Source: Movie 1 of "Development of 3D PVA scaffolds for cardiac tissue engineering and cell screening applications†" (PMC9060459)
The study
The authors make porous poly(vinyl alcohol) (PVA) scaffolds by gas foaming and freeze-drying, seed them with human induced pluripotent stem cells (hiPSCs, reprogrammed from a healthy donor's T lymphocytes), and test growth and differentiation into cardiomyocytes.

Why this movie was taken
It is part of the functional check of cells differentiated on the scaffold. The hiPSCs were seeded on a Matrigel-coated scaffold, treated with a cardiomyocyte differentiation kit, and filmed at about day 14 of differentiation. The methods describe an optical microscope (Zeiss Axiovert 25) and a digital camera. The view is greyscale transmitted light with no fluorescent marker. The frames show a computer monitor with the live image; the 255 at the left is part of the software display, not a clock. The whole screen shifts between first and last frames, so camera movement must be separated from sample movement. Single panel; no scale bar or time stamp; frame interval not stated. No structure is labelled.

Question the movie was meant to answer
Do the cells in the scaffold show any contractile activity and, if so, where and with what timing?

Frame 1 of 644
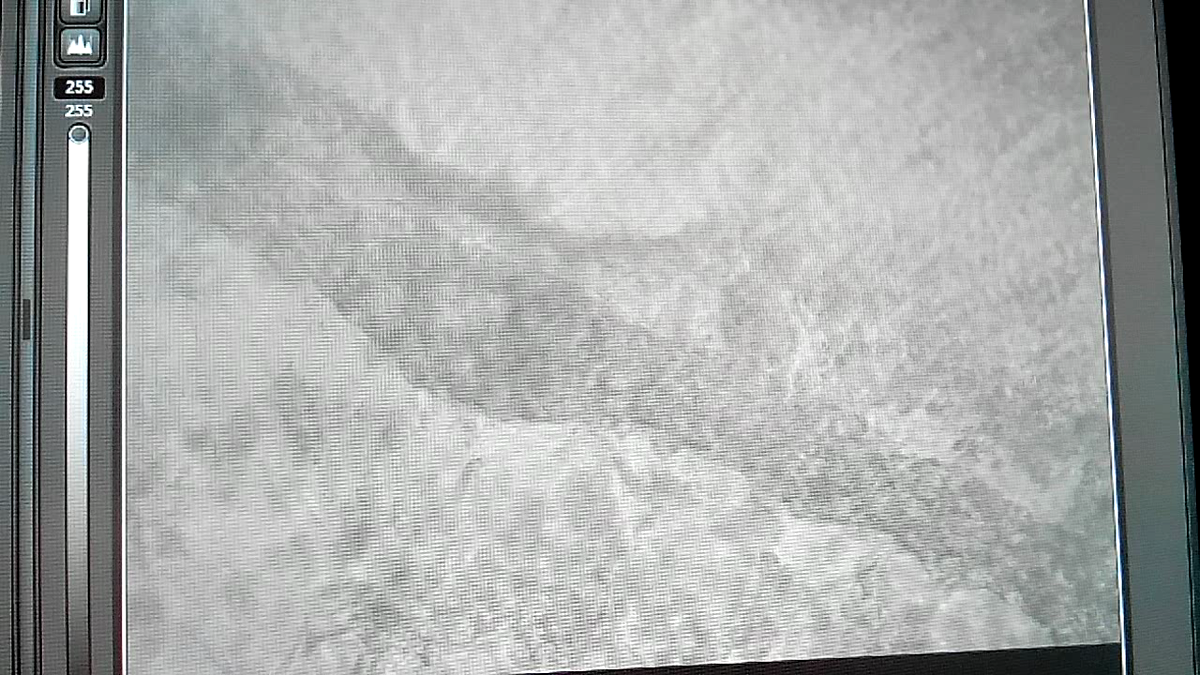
The system is a soft engineered heart tissue: hiPSC-derived cells held in a porous PVA scaffold about 14 days after cardiac induction. PVA alone offers cells little to grip, so the Matrigel coating supplies laminin and collagen IV for integrins to bind. At this age, hiPSC-cardiomyocytes in other cultures often beat without a stimulus. Their immature membranes drift to threshold, calcium enters through L-type channels and triggers further release from the sarcoplasmic reticulum, and calcium-bound troponin lets myosin pull on actin. Calcium reuptake then relaxes the cell, while gap junctions carry excitation to its neighbours. Attached cells would tug on the matrix and scaffold, which should recoil between beats. The movie asks whether such motion occurs, whether it is local or shared, and whether it is rhythmic.

For now, the tissue gives only a resting reference, since one frame cannot distinguish contracted from relaxed cells. A dense, granular band runs obliquely between paler, mottled regions; it is probably a thick scaffold strut or cell-rich tissue, because thickness and scattering make the contrast here. Individual cells and their identities cannot be resolved, and the fine regular stripes are monitor interference, not sarcomeres. Contraction would have to appear as repeated deformation within the tissue, relative to the screen border.

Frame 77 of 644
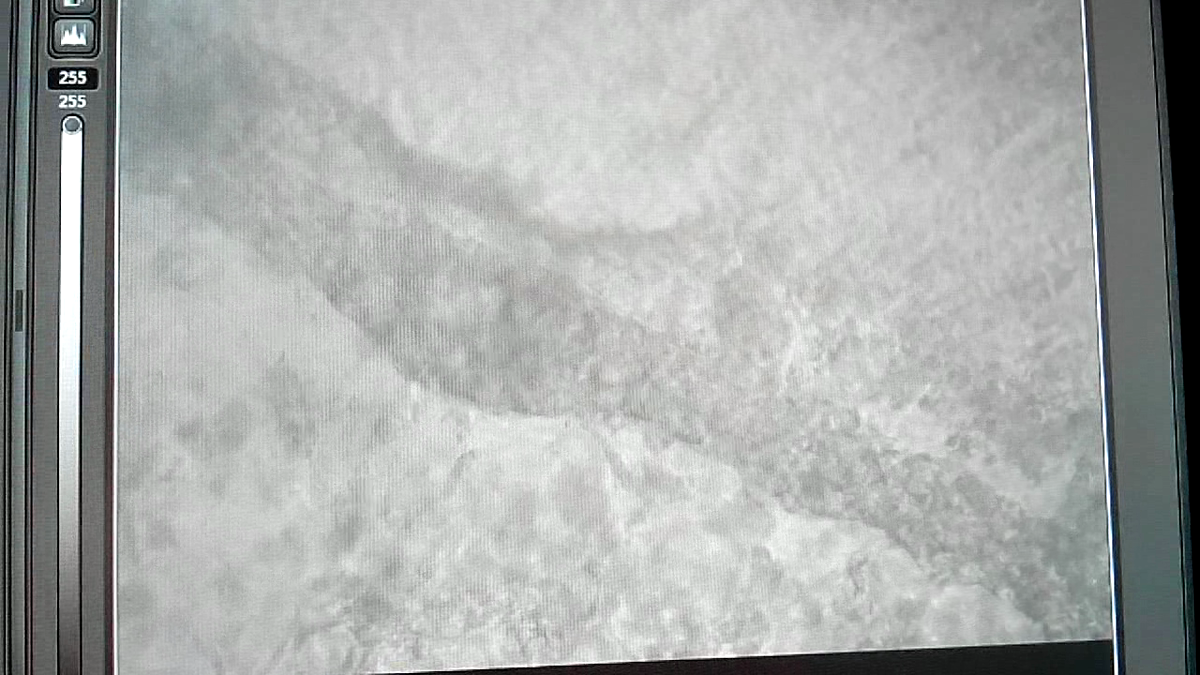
The tissue contracts and relaxes once in this interval. From about frame 10 the dense band is pulled along its own length toward its upper end; the pull peaks near frames 21 to 25 and is nearly gone by about frame 43, so the band is at rest again at frame 77. The movement is small, at most about 2 to 3% of the band's width, and is greatest in the granular part beneath the bright patches. The patches are drawn onto the band, while the pale regions on either side and their dark clumps stay with the screen border. The camera therefore cannot be the cause.

A quick pull followed by recoil to the same place is what cardiomyocytes would produce when calcium rises, cross-bridges shorten the cells and the calcium is then cleared. Contractile cells probably line or fill this band and haul on the matrix. One event does not yet show a rhythm.

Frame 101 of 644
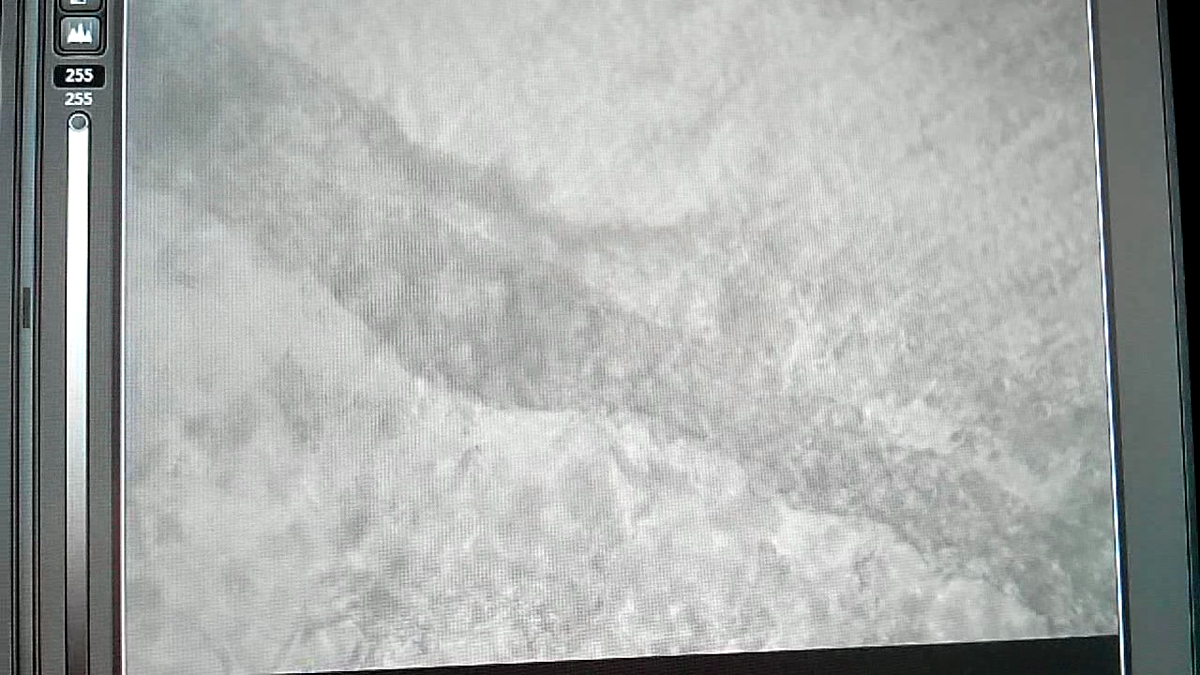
A second contraction begins at about frame 98, roughly 88 frames after the first began. The band lies still until then; by frame 101 it has moved about three-quarters of the way to full pull. It goes in the same direction, along its length toward the upper end, and again most beneath the bright patches. The pale regions beside it do not follow.

The repeat at the same site makes a spontaneous beat the best reading. In the pause, pacemaking cells would drift slowly toward threshold; once they fire, calcium entry and release recruit cross-bridges quickly, so a long still phase gives way to a fast pull. At 30 frames per second, which is not stated, the gap is about 2.9 seconds. Several parts of the band start within a few frames of each other, so many of its cells are probably coupled, by gap junctions, by mechanical linkage or by both.

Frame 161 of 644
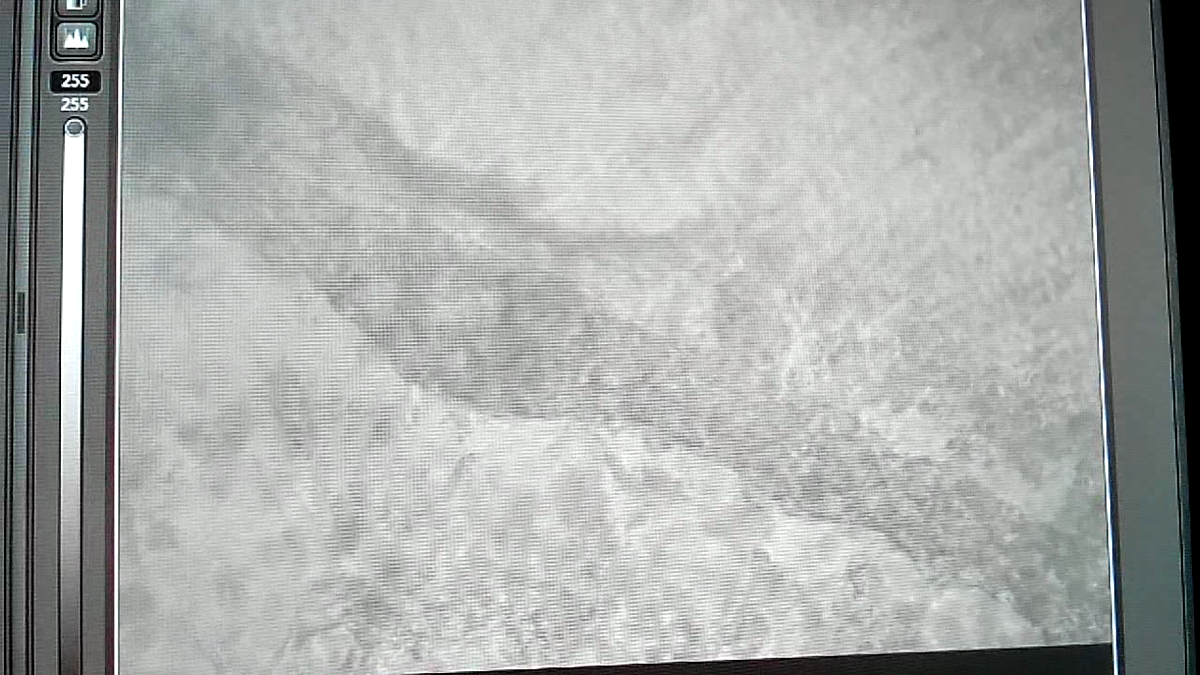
The second beat runs to completion. The band reaches full pull at about frames 109 to 115, lets go by about frame 127, and then rests through frame 161. It returns to the position it held before the beat, so the matrix and scaffold behave elastically at this scale. The pull lasts about 30 frames, roughly a third of the time between the first two beats.

Relaxation would follow as calcium is pumped back into the sarcoplasmic reticulum and exported across the cell membrane, which releases troponin and detaches myosin. At 30 frames per second, an assumption, the whole twitch takes about a second. That fits the slower single hiPSC-cardiomyocytes measured elsewhere, whose contraction takes up to about 0.45 seconds and relaxation up to about 0.6 seconds (PMC3984432). The stretched matrix probably helps by pulling the shortened cells back to length.

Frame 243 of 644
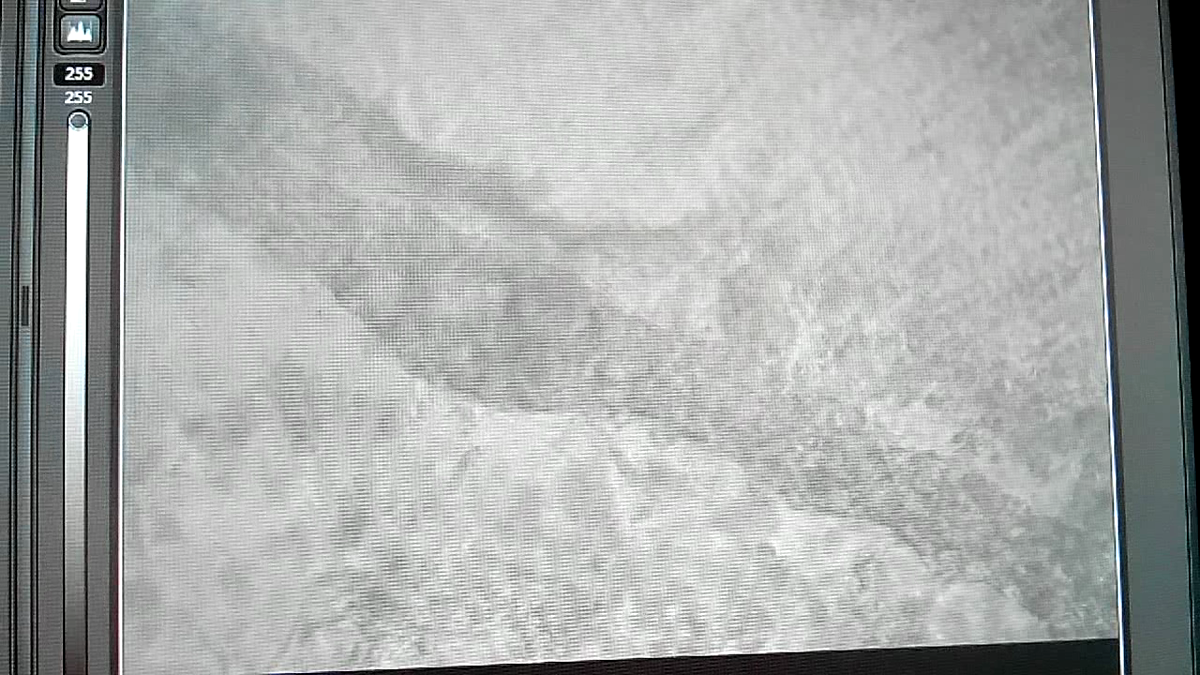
The tissue beats a third time. The band is pulled toward its upper end from about frame 188, holds near full pull until about frame 203, and recoils by about frame 214 to rest through frame 243. The onset comes about 89 frames after the previous one, close to the first gap of 88, and the pull is about as strong. The same part of the band leads in amplitude, while the pale regions stay still.

Three alike and evenly spaced beats point to a regular pacemaker driving the same group of cells each time. Membrane pacemaker currents and cyclic calcium release could both set this interval, and movement alone cannot separate them. The live image on the monitor seems to refresh only about once every nine movie frames, so the flat top and stepped edges of the beat come partly from sparse sampling and do not show stepwise contraction.

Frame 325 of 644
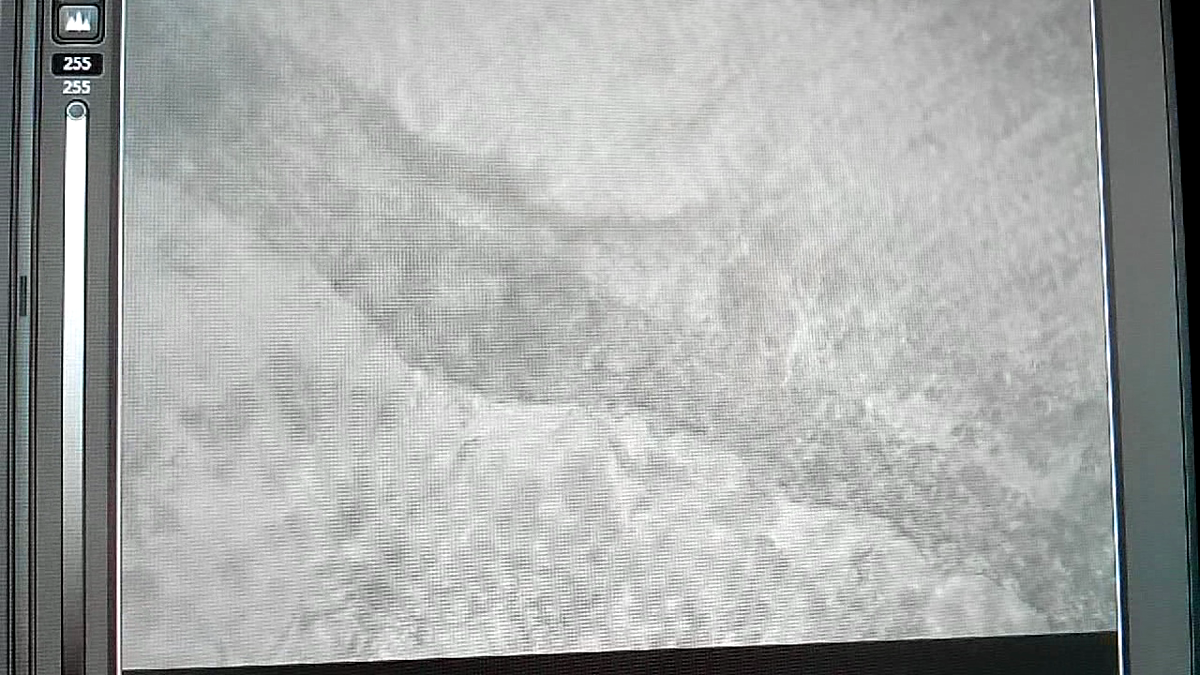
The tissue beats a fourth time, from about frame 268 to about frame 297, and is relaxed again at frame 325. The onset follows the previous one by about 80 frames, a little sooner than before but within the uncertainty set by the slow monitor refresh.

The pull is not uniform along the band. The upper half slides almost as one piece, the granular part beneath the bright patches moves farthest, and tissue closer to the far end moves less. The band therefore shortens slightly, by up to about 1%, just on the upper side of the most mobile part and is stretched by a similar amount on the far side. Actively shortening cells joined in series with weaker or passive material would do this, because the strong segment lengthens its neighbour. The sliding of the upper half suggests that some of the force is anchored beyond the field, although out-of-plane motion could contribute.

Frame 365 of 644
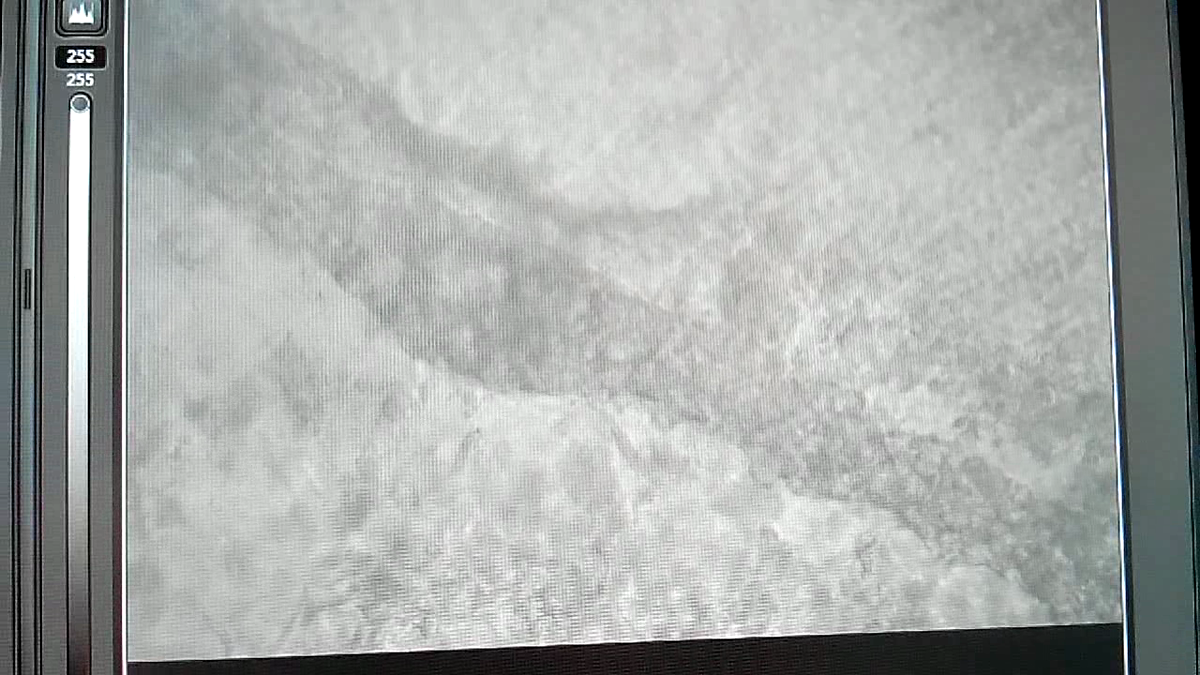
The tissue is caught at the height of its fifth beat. The band rests until about frame 348, is then pulled toward its upper end, and is still near full pull at frame 365, with the bright patches drawn onto it and the pale regions left in place. The onset is about 80 frames after the previous one.

The rhythm is slow. If filming was at 30 frames per second, which is not stated, five onsets in about 340 frames correspond to roughly 21 beats per minute. Single hiPSC-cardiomyocytes elsewhere range from about 12 to 66 per minute (PMC3984432), so immaturity alone could explain this rate. Cooling is another possibility if the sample was filmed without heating: in one hiPSC-cardiomyocyte preparation the rate fell from 78 per minute at 36 °C to 29 at 24 °C (PMC10098744). Pacemaker currents and calcium cycling both slow in the cold.

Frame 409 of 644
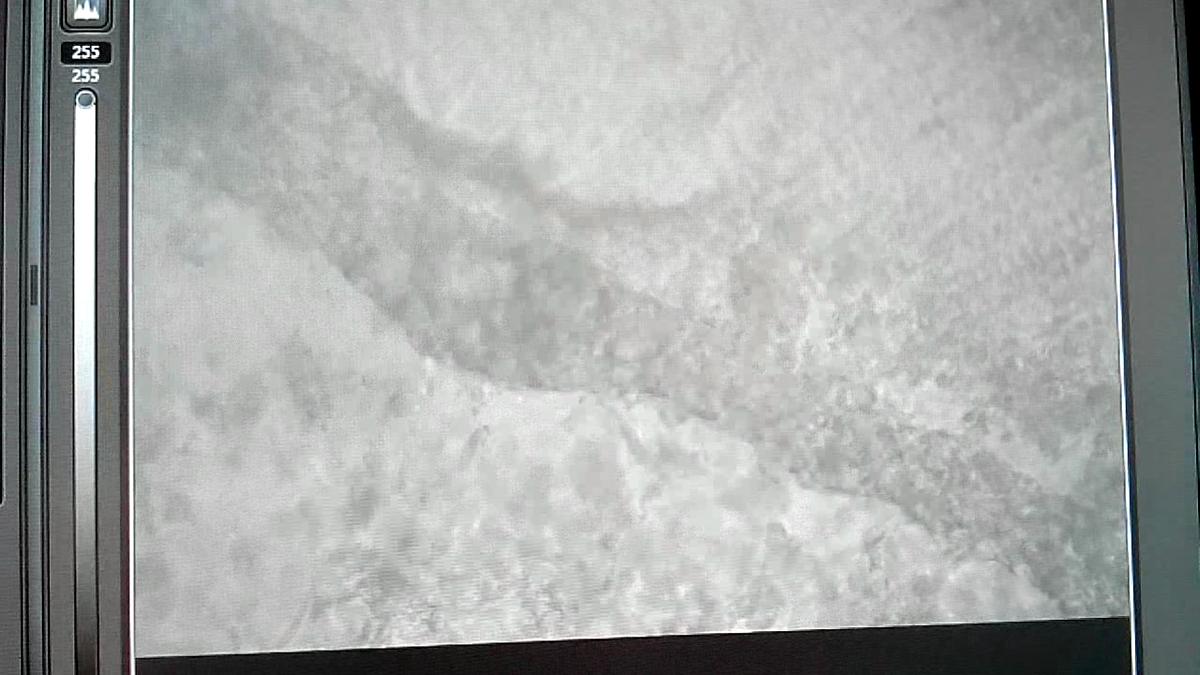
The tissue relaxes from its fifth beat and then rests. The band begins to let go just after frame 365, has lost most of its displacement by about frame 375, and keeps a small remainder for several frames more before settling. It does not contract again by frame 409. The grain that comes and goes over the neighbouring clumps is monitor interference and does not report relaxation.

The fast release with a slower tail fits calcium falling quickly at first and then more gradually, or a viscous matrix giving back the last of its strain late; the movement cannot tell these apart. The quiet stretch is diastole, not failure, because it is no longer than the earlier pauses. During it, calcium stores would refill and sodium and calcium channels recover from inactivation, which readies the cells for the next beat.

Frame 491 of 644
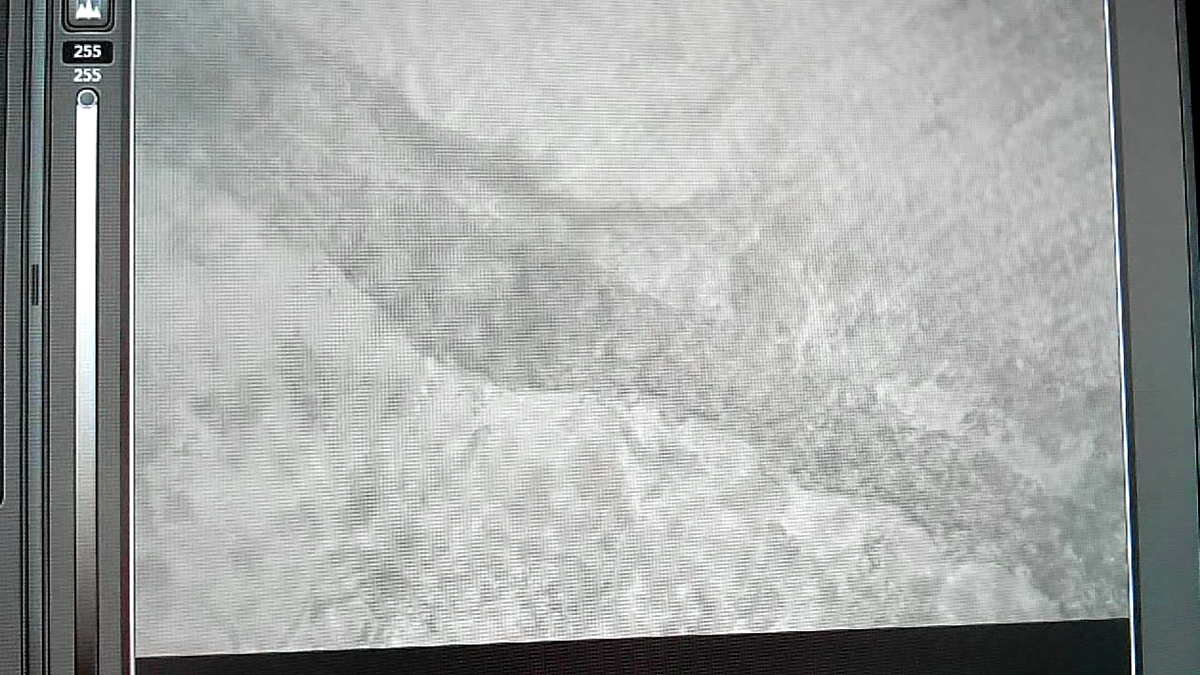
The tissue beats a sixth time. The band starts to move at about frame 430, is near full pull from about frame 440 to 453, and is almost back by frame 464, then rests through frame 491. The onset comes about 83 frames after the fifth, so the rhythm holds.

The beat stays confined to the band and the tissue just above its far half. The scalloped lower margin moves with the band, but displacement fades within a short distance below it, and the dark clumps in the paler region do not measurably move. Those clumps either are not contractile or are not linked to the beating cells strongly enough to move with them. They could be non-cardiac or dead cells, or scaffold texture in another plane. They also show no rhythm of their own, which argues against visibly beating, independent cardiac islands there. Weak electrical activity without movement would go unseen.

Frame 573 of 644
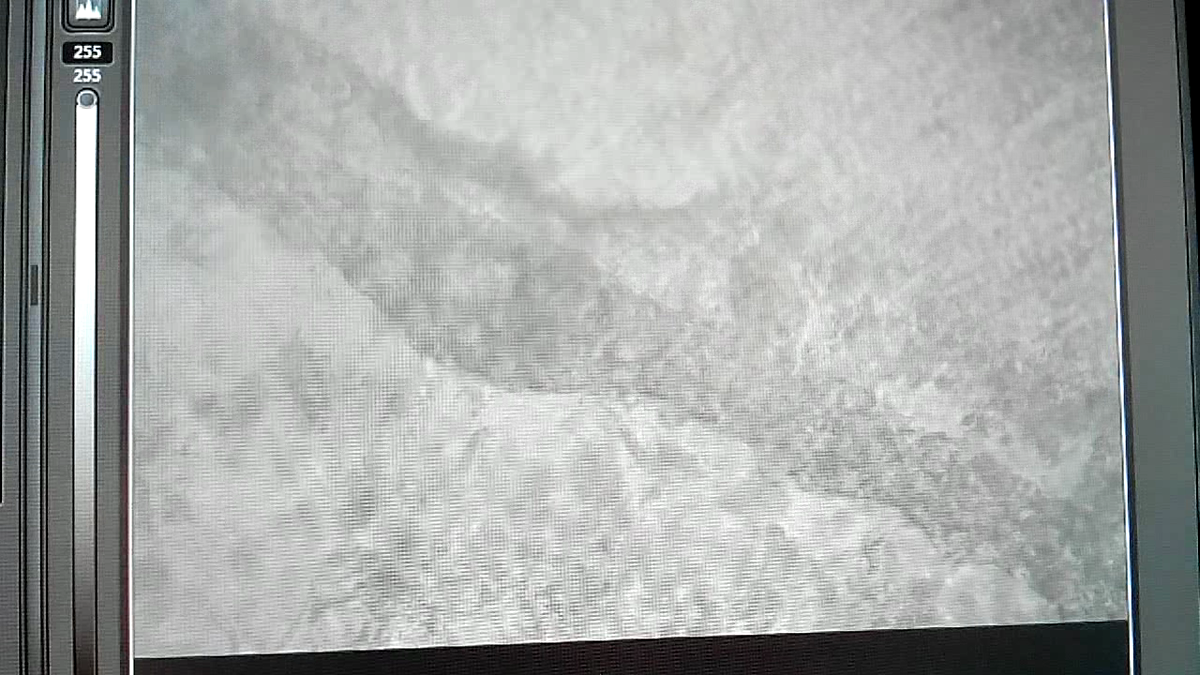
The tissue beats a seventh time, from about frame 516 to about frame 545, and the band is relaxed again at frame 573. The gap since the sixth onset is about 86 frames. Direction and site are unchanged: the band is hauled toward its upper end, most strongly beneath the bright patches.

The strength of the pull has varied by only about 15% from beat to beat, with no alternation of strong and weak beats and no clear fatigue. Each cycle therefore probably releases a similar amount of calcium and reloads the stores before the next, as the long pause would allow. Steady amplitude also suggests that the same population of cells is recruited each time, without intermittent conduction failure inside the band. Movement is only an indirect measure of force, however, because the scaffold resists it, so small changes in force or calcium would not show.

